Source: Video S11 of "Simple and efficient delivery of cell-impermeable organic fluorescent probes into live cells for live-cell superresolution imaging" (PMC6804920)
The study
The authors test peptide vehicles, including one called PV-1, for carrying organic fluorescent probes that do not cross the cell membrane into living cultured cells, and use the labelled cells for structured illumination microscopy (SIM).

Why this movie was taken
It is one of several dual-colour live SIM recordings of two organelles together. Live human U-2 OS cells expressing SNAP-Sec61β, a tag on the endoplasmic reticulum (ER), were incubated for 1 h with PV-1 (4 µM), SNAP-Alexa 488 (5 µM, labels the ER) and Morph-Alexa 647 (3 µM, labels lysosomes). The colours are not stated in the text; from the probes and the frames, green should be the ER and magenta the lysosomes. Single panel, a small region of a cell. The printed clock (read as min:s) runs from 00:00 to 02:00 over 16 frames, so about 8 s apart; "4 frames/s" appears to be the playback speed. Scale bar probably 1 µm, as in the matching figure.

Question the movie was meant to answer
How do lysosomes and the ER network move and change shape relative to each other over time?

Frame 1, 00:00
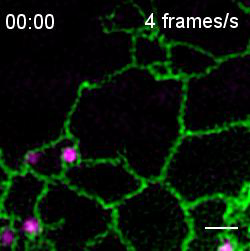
The ER in this thin, probably peripheral, part of the U-2 OS cell is a web of membrane tubules joined mostly at three-way junctions. SNAP-Sec61β, a membrane protein of the translocon, reports where that membrane lies. From other work, reticulons and REEPs hold tubules in high curvature, atlastins fuse them into junctions, and new ones grow by motors, growing microtubule tips or attachment to motile organelles such as lysosomes, while membrane tension slides junctions and shrinks loops (PMC11494354). Lysosomes, acidic degradative organelles, travel on the same microtubules and are tethered to the ER at contact sites, so a moving lysosome can tow a tubule or a tubule can restrain a lysosome. The recording asks how the two move and reshape each other over two minutes.

At the start the network is mostly connected, with open meshes up to about 3.5 µm wide if the bar is 1 µm, and a denser patch of ER at one edge. Five lysosomes all lie against ER; the brightest, about 0.3 µm across at half its peak signal, is nearly wrapped by tubules at a mesh corner. Proximity suggests contact but cannot prove tethering. A short tubule near the lower lysosome pair ends freely, perhaps growing or retracting. A frayed junction in the close-up may be a tubule moving during the SIM exposures, since motion between raw images distorts the reconstruction.

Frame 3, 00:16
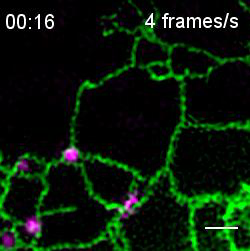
The ER is being remodelled around lysosomes that behave differently. The brightest wrapped lysosome barely moves, while the small mesh above it closes and its tubules come to converge on the lysosome. It may act as an anchor held by ER contacts, although tension elsewhere in the web could also have slid the junction there.

Another lysosome enters from the lower edge and moves at least 1 µm along an ER strand in the last 8 s, consistent with motor transport on a microtubule. Its striped, broken outline is probably motion during the SIM exposures, not fragmentation. The ER beside it looks frayed and doubled, so it may be jostling or towing that membrane.

The free-ended tubule is growing: it straightens and its tip advances about 0.3–0.4 µm without reaching a partner. The frayed tubule beside the anchored lysosome has straightened, supporting the earlier motion reading. The lysosome near the dense ER patch has left view, or focus.

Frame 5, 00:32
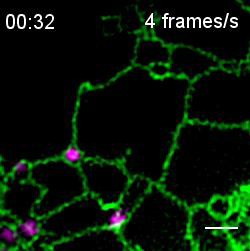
The ER has closed a new connection. The free-ended tubule beside the lower lysosome pair grows a further 0.2 µm or so by 00:24, and by 00:32 it meets the strand running down from the anchored lysosome. That strand now bends toward it, suggesting a true, tension-bearing junction, probably fused by atlastin, and dividing one mesh into two.

The mobile lysosome has reversed, going back about 0.5 µm toward the lower edge. At 00:24 it is drawn out and broken within an ER loop, so it was probably still moving; by 00:32 it is compact at an ER junction. Opposing dynein and kinesin pulls could explain this, as could recoil of attached ER. The junction ahead of it slides roughly 0.5 µm the same way, which fits towing but does not prove it.

Near the dim lysosome, a junction slides along to it, shrinking the loop there. The brightest lysosome stays put, supporting the anchor idea. At the dense patch, ER now encloses a round gap, perhaps a fenestration or an unlabelled organelle.

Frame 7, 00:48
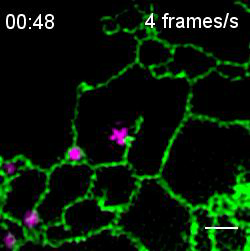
The mobile lysosome turns again and makes its longest run, and the ER extends with it. It moves about 1.1 µm along the ER by 00:40, then at least 1.7 µm more into the middle of a mesh that was empty of ER. A new tubule now runs from the strand behind it to its flank and, as a separate-looking segment, ends almost 1 µm beyond its centre. The lysosome is probably carried by a microtubule motor, towing ER through a contact; ER tubules are known to grow by attachment to motile lysosomes as well as by their own motors (PMC11494354). The tip's lead could mean both are moving on the same microtubule. But the lysosome's star shape is motion blur in the reconstruction, so it moved during the exposures, and if the two labels were recorded one after the other the lead could be only a delay.

Behind it, two nearly parallel tubules are reduced to one plus a short crosslink, closing the narrow mesh between them.

The anchored lysosome still holds, while the junction beside it slides about 0.4 µm toward the new tubule's base, consistent with a pull. The junction formed by 00:32 survives although its tubule's far end has shifted, supporting true fusion. The round gap at the dense patch is mostly filled, which fits a fenestration closing or an organelle leaving.

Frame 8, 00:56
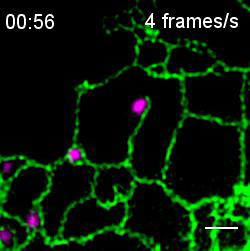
The lysosome keeps running into the open mesh and the ER tubule beside it lengthens. The lysosome covers another 1.1 µm or so, while the tubule's tip advances only about 0.6 µm. The tubule is now continuous from a stable base, about 2 µm long, and curls around the lysosome's flank. The lysosome has caught up with a tip that seemed to lead it, so a shared microtubule with a contact at the tip is possible; simple towing also fits if that lead was a delay between the two labels' exposures. The lysosome's compact outline suggests it has slowed or paused.

Nearby, a long tubule appears to have come off its junction, leaving a small gap, while the strand it met sags about 0.2 µm away, as if tension was released; a dim link could remain.

Far from any labelled lysosome, a straight ER strand about 3.5 µm long now runs from the dense ER to the upper network, closing two meshes at the edge of view. It may have grown within 8 s or slid in from outside the field.

Beside the lower lysosome pair, the tubule joined by 00:32 keeps its junction with the strand from the anchored lysosome, but its free-swinging far end now meets the ER strand below and its side link toward the pair is gone. Sliding along the neighbouring membrane would explain this. The anchored lysosome still holds.

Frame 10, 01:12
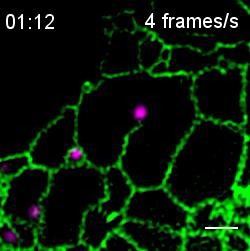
The mobile lysosome has paused, and the ER tubule beside it draws back. The lysosome shifts only about 0.2 µm, while the tubule goes from curling along its flank to ending just beneath it, its tip about 0.8 µm shorter. At 01:04 a faint, broken strand seems to continue past the lysosome toward the far side of the mesh, perhaps a brief bridge that failed to fuse. Loss of the pulling force, with membrane tension retracting an unfused tip, would fit.

Elsewhere two tubules about 2 µm long appear within 8 s, one enclosing a new mesh outside the anchored lysosome, the other cutting across the mesh below the mobile lysosome's. No labelled lysosome leads either, so lysosome towing is not needed. ER tubules in other cells grow at about 1 µm/s (PMC11494354), fast enough to form between frames; motor-driven sliding along a microtubule is likely, though a strand could also peel off a neighbour.

Beside the mobile lysosome's mesh, the tubule that seemed detached now meets its strand at a clean three-way junction, so it either refused or was never fully separated. Below, a curled crosslink collapses into a short, bright membrane stub, probably by retraction. The anchored lysosome still holds.

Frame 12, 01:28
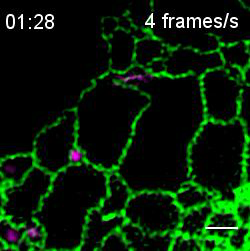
The mobile lysosome resumes its run, and the ER tubule follows it across the mesh. By 01:20 the lysosome has barely moved, but the tubule straightens and reaches its flank again. In the next 8 s the lysosome crosses about 1 µm to the far strand, drawn into a streak by motion during the exposures. The tubule lengthens by over 1 µm and turns sharply beneath it. Stalling and growing together favours a persisting or renewed contact, with motor-driven towing; the bend may mark a switch between microtubules. The tip lies close to the far strand, but fusion is not clear.

Nearby, the foot of the long tubule slides roughly 0.8 µm toward the dense ER, where a small new mesh appears. A small ER ring beyond the anchored lysosome collapses into a bright knot, then a plain strand. One of the lower lysosomes moves about 0.6 µm along its strand, ending within an ER loop. The anchored lysosome holds although its surrounding loop tightens.

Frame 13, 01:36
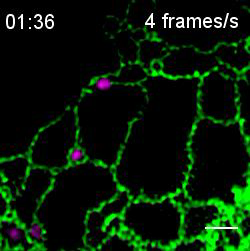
The lysosome keeps moving, now alongside the far ER strand, and the tubule it accompanied appears to join that strand. The lysosome is about 0.9 µm farther on and compact again, so it has probably slowed or paused. The tubule's tip had lain level with the faint front of the lysosome's streak, about 0.3 µm short of this spot, so tip and lysosome travel closely together but which one leads cannot be told. A short link now ties the tubule's bend to the far strand in what looks like a new three-way junction, probably made by atlastin. Below it, the tubule is faint with a small gap, so tension may have thinned or severed it, though motion during the exposures could also break its image.

Elsewhere ER meshes close. Two tubules below the moving tubule's base merge into one, and the new mesh beside the dense ER shrinks to a tiny triangle as its sides come together. Beside the far strand, a small mesh tightens into a ring about 0.3 µm wide. The anchored lysosome holds within its ER ring, while the dim one leaves view or focus.

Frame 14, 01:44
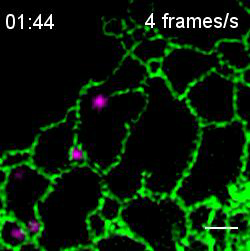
The mobile lysosome turns back, moving about 0.5 µm off the far strand into the mesh, and the ER tubule ending at its flank swings with it. Their joint change of direction strengthens the case for physical contact, though tip and lysosome could still share a microtubule. The link from the tubule's bend to the far strand persists, supporting true fusion. The tubule looks nearly continuous again across its earlier gap, so stable severing is unlikely; its base slides about 0.4 µm toward the anchored lysosome, which stays put.

ER remodels without labelled lysosomes too. The tiny triangle beside the dense ER collapses into a single tubule, while a free-ended tubule about 0.6 µm long sprouts nearby. Another junction slides roughly 0.9 µm into the large central mesh, bending its strands into a V, probably under motor pull or shifting membrane tension.

A dim lysosome reappears within an ER mesh, perhaps the one lost earlier returning to focus.

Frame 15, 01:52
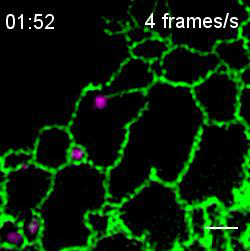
The mobile lysosome has paused again, with the ER tubule still ending at its flank. That fits a maintained contact but cannot test towing. The link at the tubule's bend persists, now joining near the junction beside the former small ring, whose sides have loosened. The arm below the bend again shows a small gap, so its continuity is uncertain.

The ER web shifts mainly by junction sliding. The junction drawn into the central mesh moves back about 0.6 µm and its V flattens, suggesting that a temporary pull was released and membrane tension restored it. The free-ended tubule shortens to about 0.3 µm while its base advances roughly 0.5 µm, peaking the parent strand; a pull on the tip, or tension in the strand, could do this.

Above the anchored lysosome, which stays in its ER ring, two tubules zip together as their junction slides about 0.7 µm. A small mesh in the lower ER narrows to a slit. The dim lysosome now lies on an ER strand.

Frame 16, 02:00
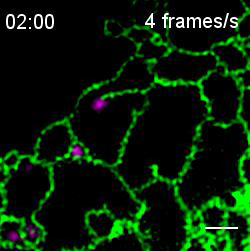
The ER ends the recording still remodelling mainly by junction sliding, away from the paused mobile lysosome. The tubule descending from near the anchored lysosome shifts its foot about 1 µm, leaving a nub on the small mesh it had bordered, and now runs straight and diagonally. The strand carrying the free-ended tubule shortens and meets it partway along. Tension could drive this zipping, though 8 s sampling cannot exclude release and refusion. The free tubule itself hardly grows.

The mobile lysosome moves under 0.1 µm and the ER tubule still ends at its flank, so contact probably outlasts transport. The arm below the bend looks more continuous, again arguing against stable severing.

Near the dim lysosome, ER strands merge and shrink a mesh to a small ring, leaving the lysosome just off the membrane; that contact was probably weak or incidental. The anchored lysosome remains at its junction. Over two minutes, lysosomes accompany some ER growth, but much remodelling proceeds without labelled lysosomes.

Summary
The ER in this U-2 OS cell is a web of membrane tubules reported by SNAP-Sec61β. From other work, motors, microtubule tips and motile organelles, including lysosomes, pull tubules out, new tubules fuse with those they meet, and membrane tension slides junctions and closes loops (PMC11494354). Lysosomes share the microtubules and can be tethered to the ER.

One bright lysosome stayed at an ER junction throughout, drifting only about 0.3 µm, while meshes closed and opened around it. Another entered by 00:08, reversed by 00:32, then ran at up to about 0.2 µm/s into an empty mesh by 00:48 as an ER tubule extended beside it. The tubule retracted during the pause at 01:12, crossed the mesh with the lysosome by 01:28 and joined the far strand by 01:36. That link persisted to 02:00, leaving the mesh divided apart from a small intermittent gap in the tubule's arm, while a side arm still ended at the lysosome. Elsewhere, a tubule joined its neighbour by 00:32 and two others, about 2 µm long, appeared by 01:12 without a labelled lysosome leading any of them; a strand about 3.5 µm long also grew or slid into view at 00:56, and other junctions slid and meshes closed through to the end.

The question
The movie answers the question partly. It shows lysosomes and ER moving together in one clear case: the mobile lysosome runs from 00:40, its tubule is seen extending at 00:48–00:56, both stop or draw back by 01:12, advance at 01:28 and turn back at 01:44. The frames at 01:36–02:00 show the lasting change, a new ER connection across the mesh. Another lysosome holds still at a junction throughout, and much ER remodelling proceeds without labelled lysosomes. The lysosomes themselves show no convincing shape change, because star and streak outlines probably come from motion during the SIM exposures. Cause is unresolved: microtubules and tethers are unlabelled, sampling is 8 s, the order in which the two labels were exposed is not given, and only one lysosome makes long runs.

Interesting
1. The moving lysosome and the ER tubule's tip stayed together through a run, a pause, a second run and a turn, which makes physical contact likely. Whether the lysosome tows the tip or both ride one microtubule is open. At 00:48 the tip lay almost 1 µm beyond the lysosome's centre, but the lysosome was moving during its exposures, so a delay between labels could create that lead. Faster imaging with simultaneous exposure and labelled microtubules, plus depletion of ER–lysosome tethers such as VAP or protrudin, would test this.

2. The stationary lysosome kept its place at an ER junction while neighbouring junctions slid by up to about 1 µm. It may stabilise that junction, or both may sit on a fixed microtubule crossing. In U-2 OS cells the ER protein SNX19 tethers endolysosomes and lowers their motility (PMC8316374), so the ER could equally be holding the lysosome. Its stability is clear, but an anchoring role is a guess. Optically pulling the lysosome away, or releasing its tethers acutely, should free the junction if it is an anchor.

3. Small meshes shrank to rings, triangles or bright knots and then to single strands (01:28, 01:44), suggesting tension-driven closure, as in a model of the ER as a tension-driven network whose loops shrink until they vanish (PMC11494354). Closure is fairly certain, the mechanism here less so. Nocodazole, altered membrane tension or atlastin inhibition, with faster imaging, could separate tension from pulling and refusion.

